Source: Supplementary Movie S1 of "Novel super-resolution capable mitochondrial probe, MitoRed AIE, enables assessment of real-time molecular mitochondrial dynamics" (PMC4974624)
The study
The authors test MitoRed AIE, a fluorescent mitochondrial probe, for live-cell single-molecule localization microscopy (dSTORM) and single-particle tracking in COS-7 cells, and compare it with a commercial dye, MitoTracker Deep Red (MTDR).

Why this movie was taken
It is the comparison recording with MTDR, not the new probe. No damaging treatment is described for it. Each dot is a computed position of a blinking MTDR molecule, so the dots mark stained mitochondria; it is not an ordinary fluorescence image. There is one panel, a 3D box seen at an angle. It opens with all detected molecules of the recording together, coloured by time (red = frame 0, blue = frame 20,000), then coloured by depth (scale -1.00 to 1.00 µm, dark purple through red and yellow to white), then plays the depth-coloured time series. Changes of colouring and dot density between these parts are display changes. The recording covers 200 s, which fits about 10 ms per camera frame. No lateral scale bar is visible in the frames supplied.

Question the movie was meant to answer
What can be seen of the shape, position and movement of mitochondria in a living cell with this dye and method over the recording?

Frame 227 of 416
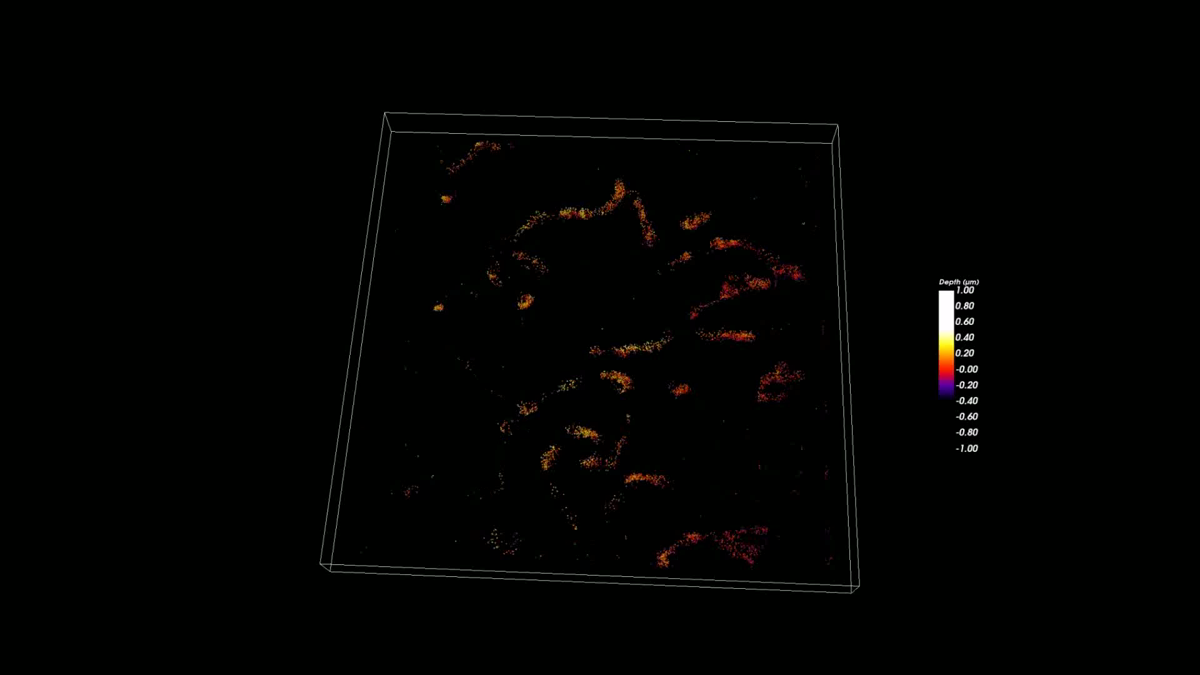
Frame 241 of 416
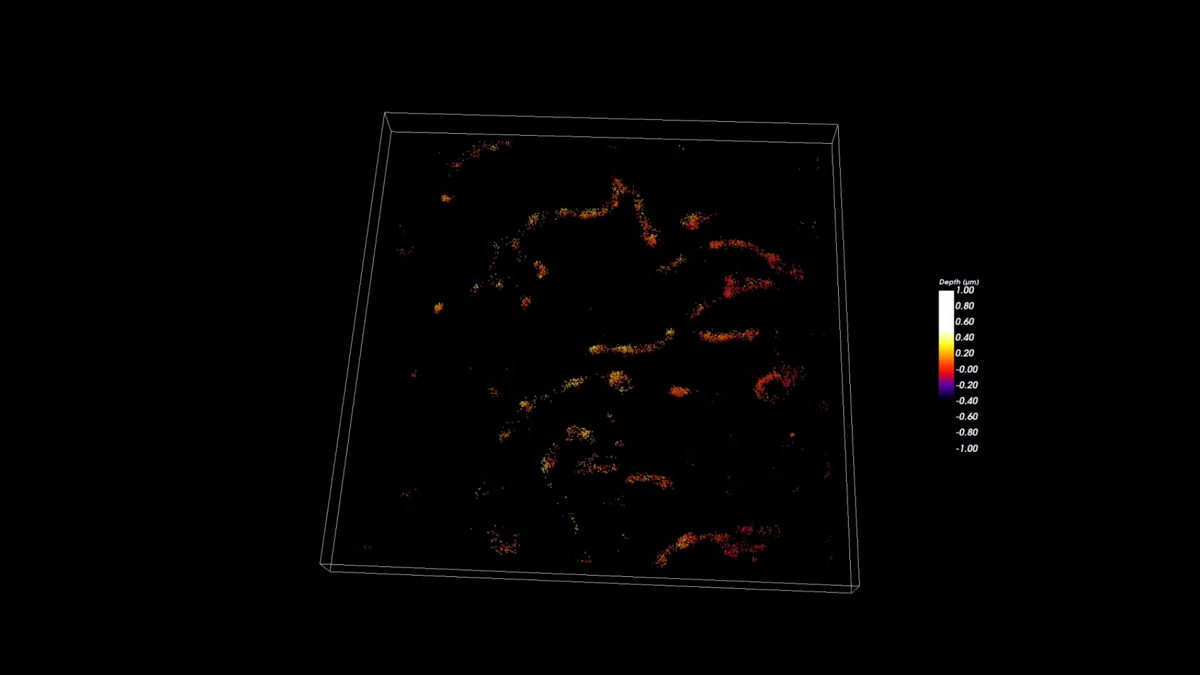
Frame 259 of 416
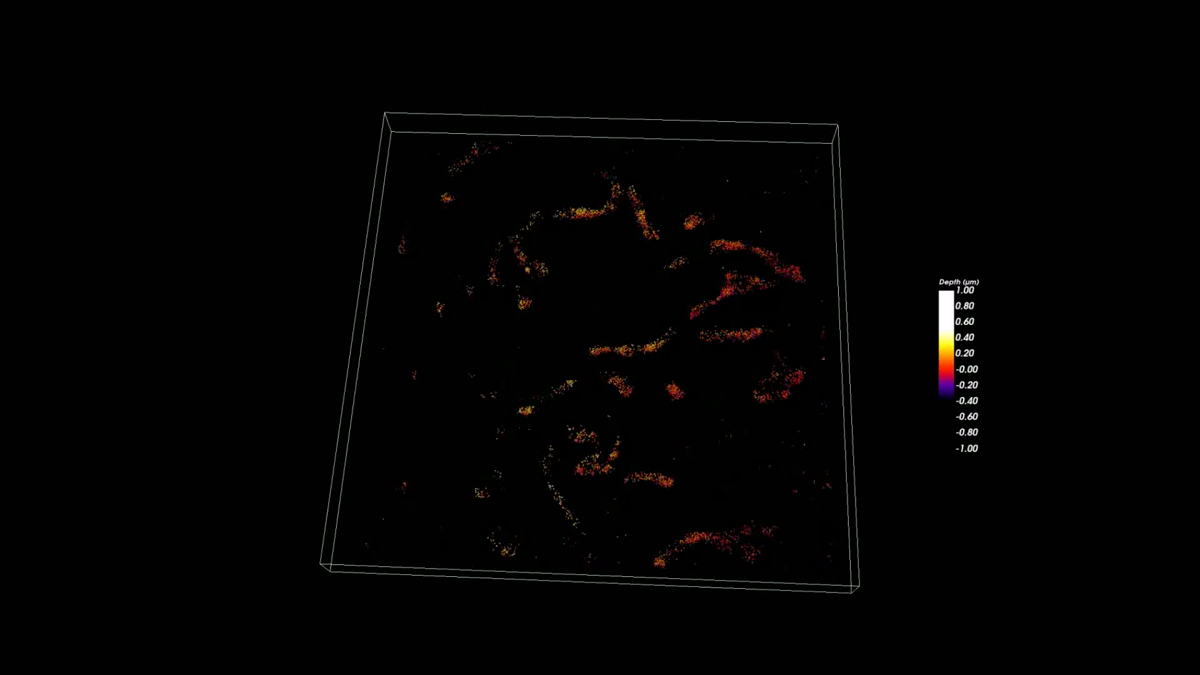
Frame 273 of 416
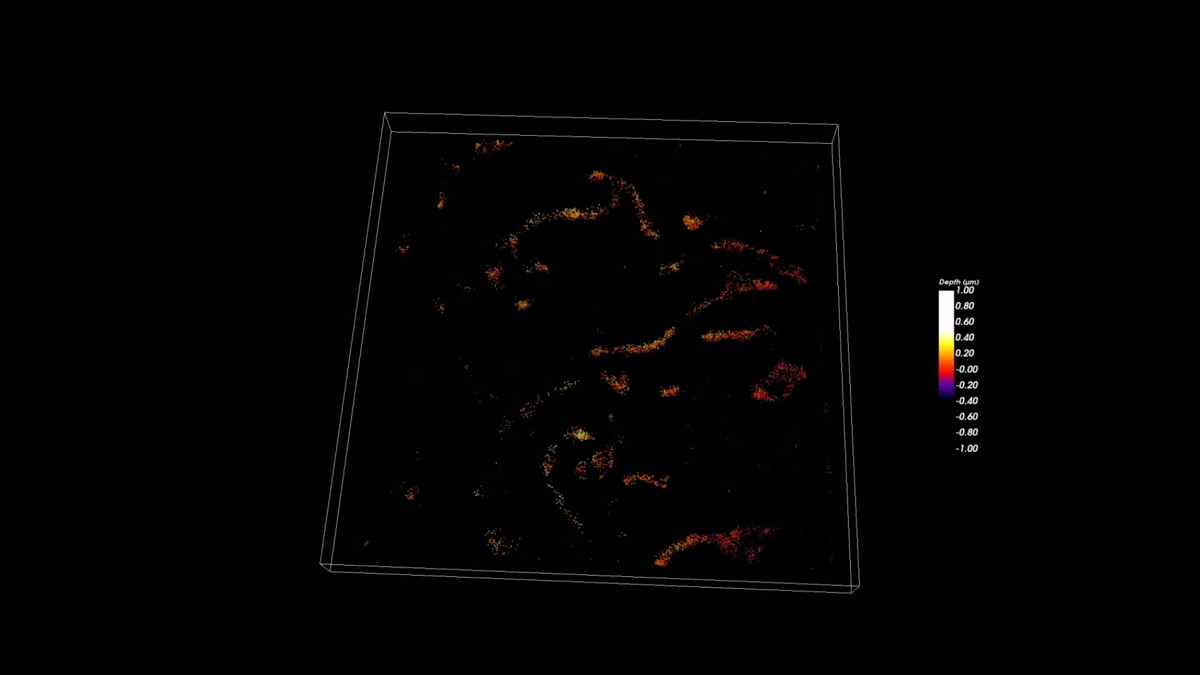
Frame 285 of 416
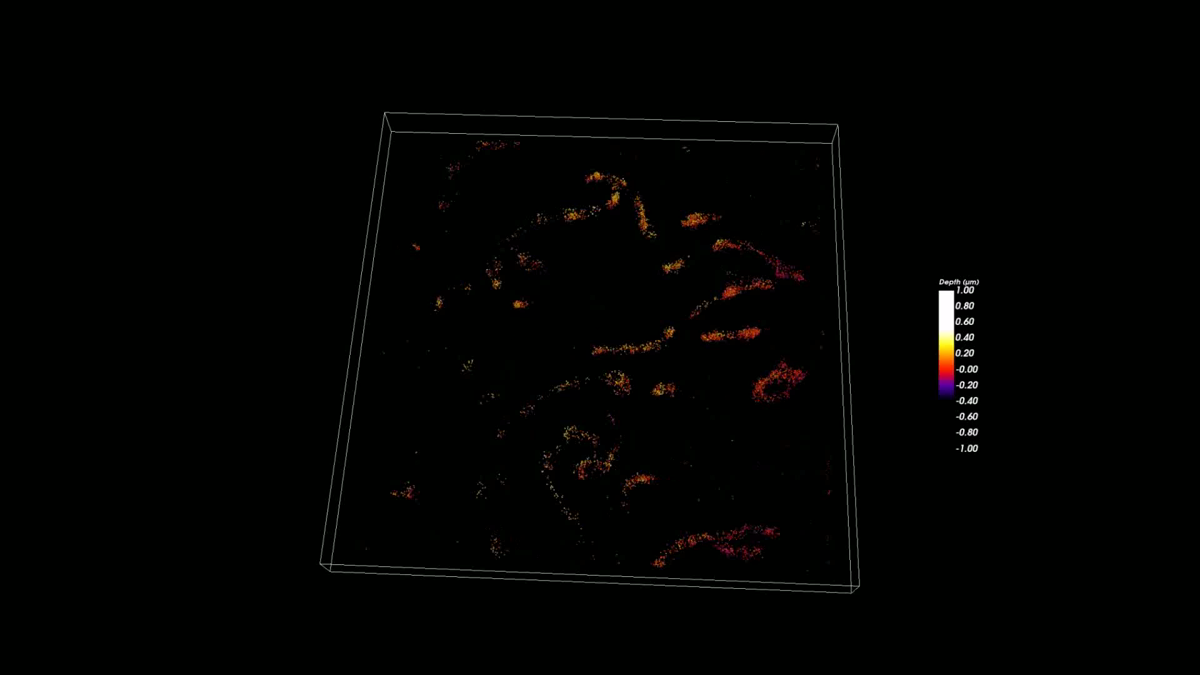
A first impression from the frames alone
An arm grows from a bend and its contact appears to alternate between two flanks. Seen: the bend rises to a peak by about 210-222, and a bent-back arm is clear from about 269 and persists. The arm lines up sometimes with the inner flank (285, 315) and sometimes with the outer flank (299, 362, 409), and the inner flank's upright part is nearly empty at the end. Known: motors can pull tubules from mitochondria, and fission or transient fusion can occur at junctions. Inference: this may be branch formation followed by partner exchange at a three-way junction, which would transfer the arm from one mitochondrion to another. Two overlapping tubules sliding past each other explain it almost as well, since a gap was already present at 153.

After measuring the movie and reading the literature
Mitochondrial side arm grows; partner swapping not supported
At one bend of one mitochondrion in one living cell, a short side arm appears and stays for about 100 seconds; strong back-and-forth swapping between the two flanks is not seen, but one flank becomes sparse near the end, for reasons this recording cannot settle.

What cannot be tested comes first. This is one bend in one cell, marked by a single dye, so fusion, fission and motor pulling are all untested. The one available check on whether the arm joined the right-hand tubule came out negative.

A long mitochondrion runs to a sharp bend and continues as a descending limb. The movie is 38 separate renderings of about 5 s, each held for several frames, so single frames are sparse samples.

The arm is real. Its region is empty in 17 of 17 early windows and occupied in 21 of 21 later ones. A nub thickens at the bend in w9-16, leans left, and the tip moves from x 611 in w16 to 584 in w22, then stays. Pooled images place the nub on the left limb, which suggests, without proving, that the left tubule's end extended or slid past the bend.

Alternating contact is not supported. Left and right links do not oppose each other (r = -0.01). Artificial alternation that emptied links by 75% or more would have been detected; halving would sometimes have been missed. The nearer flank comes in blocks, 5 runs where 8.2 are expected.

Late in the movie the left link falls from 66 to 22 pixels and the bridging gap doubles, 11 to 22 px. Several measurements limit this. The right limb also dims (98 to 57). After correcting for that, the fall is significant at three thresholds and not at the strictest (p = 0.0045, 0.014, 0.038, 0.23). Four of 63 control boxes fall as far, and the link refills in w34. In favour, the shaft end beside the gap stays filled (ratio 0.98). Thinning, constriction, withdrawal and true division all remain possible.

Handover to the neighbour is weaker still. The nearer flank shifts to the right in 7 of 8 late windows, but the right link is sparse throughout (7, 16, 14, 14), and an emptying left side would produce the same shift. Depth colours agree to about 0.04 micrometre, which speaks against one tubule crossing over another, not against side-by-side contact.

The paper does not report the event: S1 is cited as a technical reproduction, and Figs 1, 2 and 5 show statistics or other fields. None of three other movies shows the sequence by eye. The nearest published result is protrusion followed by detachment, retraction or fusion in COS-7 cells, with tubule extension and tip-to-side junctions also known. What remains is one more unlabelled instance of ordinary mitochondrial dynamics.

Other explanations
Probabilities sum to 1 with the best reading (0.5).
1. Arm real, late gap only sparse or dimming labelling of a continuous junction: 0.25. FOR: right limb dims too, w10/w13 holes, w34 refill, Fano 5-18 in link and control boxes. AGAINST: shaft end beside the gap stays filled (0.98); gap low in 7 of 8 windows.
2. Two separate tubules sliding or lying side by side throughout, with the arm just one tubule's moving end and no fission: 0.13. FOR: right link sparse before and after the arm. Crossing one above the other is disfavoured: late depth colours of left, root, right and arm (G/R 0.68, 0.57, 0.60, 0.62) differ by about 0.04 micrometre on my reading of the colour bar; side-by-side contact is not excluded.
3. One-way partner exchange (arm fuses to right, left divides): 0.08. FOR: nearer flank left 5, right 2, tied 6 of 13 in w18-30, then left 1, right 7 of 8 in w31-38 (Fisher p = 0.04, post hoc, ties dropped). AGAINST: right link does not strengthen; the score can change merely because the left side empties.
4. Repeated alternation: 0.04. AGAINST: strong alternation excluded by the injected control; weak alternation not excluded.
Drift or a view change does not explain the arm: box fixed, neighbours do not make the same move. Light damage could contribute to late thinning; untested.

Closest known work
Nearest: PMC10998583 (passages opened): in COS-7 cells and others a thin tubule protrudes from a mitochondrion, then disconnects, retracts or fuses with another; 19.5% of tubules disconnect. Same: protrusion, and possibly a later loss of connection. Differs: labels and many events; here the arm is about tubule-wide (by eye), lies against a neighbour, and disconnection is unproved.
PMC7478960 (passages opened): in COS-7 cells tubules extend from tips or sides of mitochondria at ER contacts, driven by KIF5B, and build networks. Same kind of extension; motor untested here.
PMC3486901 (passages opened): tip-to-side fusion and fission produce three-way nodes.
PMC3359327 (passages opened): consecutive fission and fusion in HeLa and MEF cells, covering partner exchange in principle.
Left as new: only one more, unlabelled instance. Shim et al. 2012, cited by the source for MTDR imaging, was searched for and not found.

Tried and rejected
First crop was off the structure and one script failed; redone. The fixed-path profile misses the bowed left limb in w17-20, so wider boxes were used. The control 'other tub.' in a check fell on the colour bar and is discarded; the 41-box control there included the colour bar too and is replaced by 63 moving boxes. Poisson tests were not used: a localization covers several pixels and molecules blink repeatedly. Window permutations treat 5 s windows as exchangeable and all late-drop tests were chosen after viewing. No lateral scale, so lengths stay in pixels.

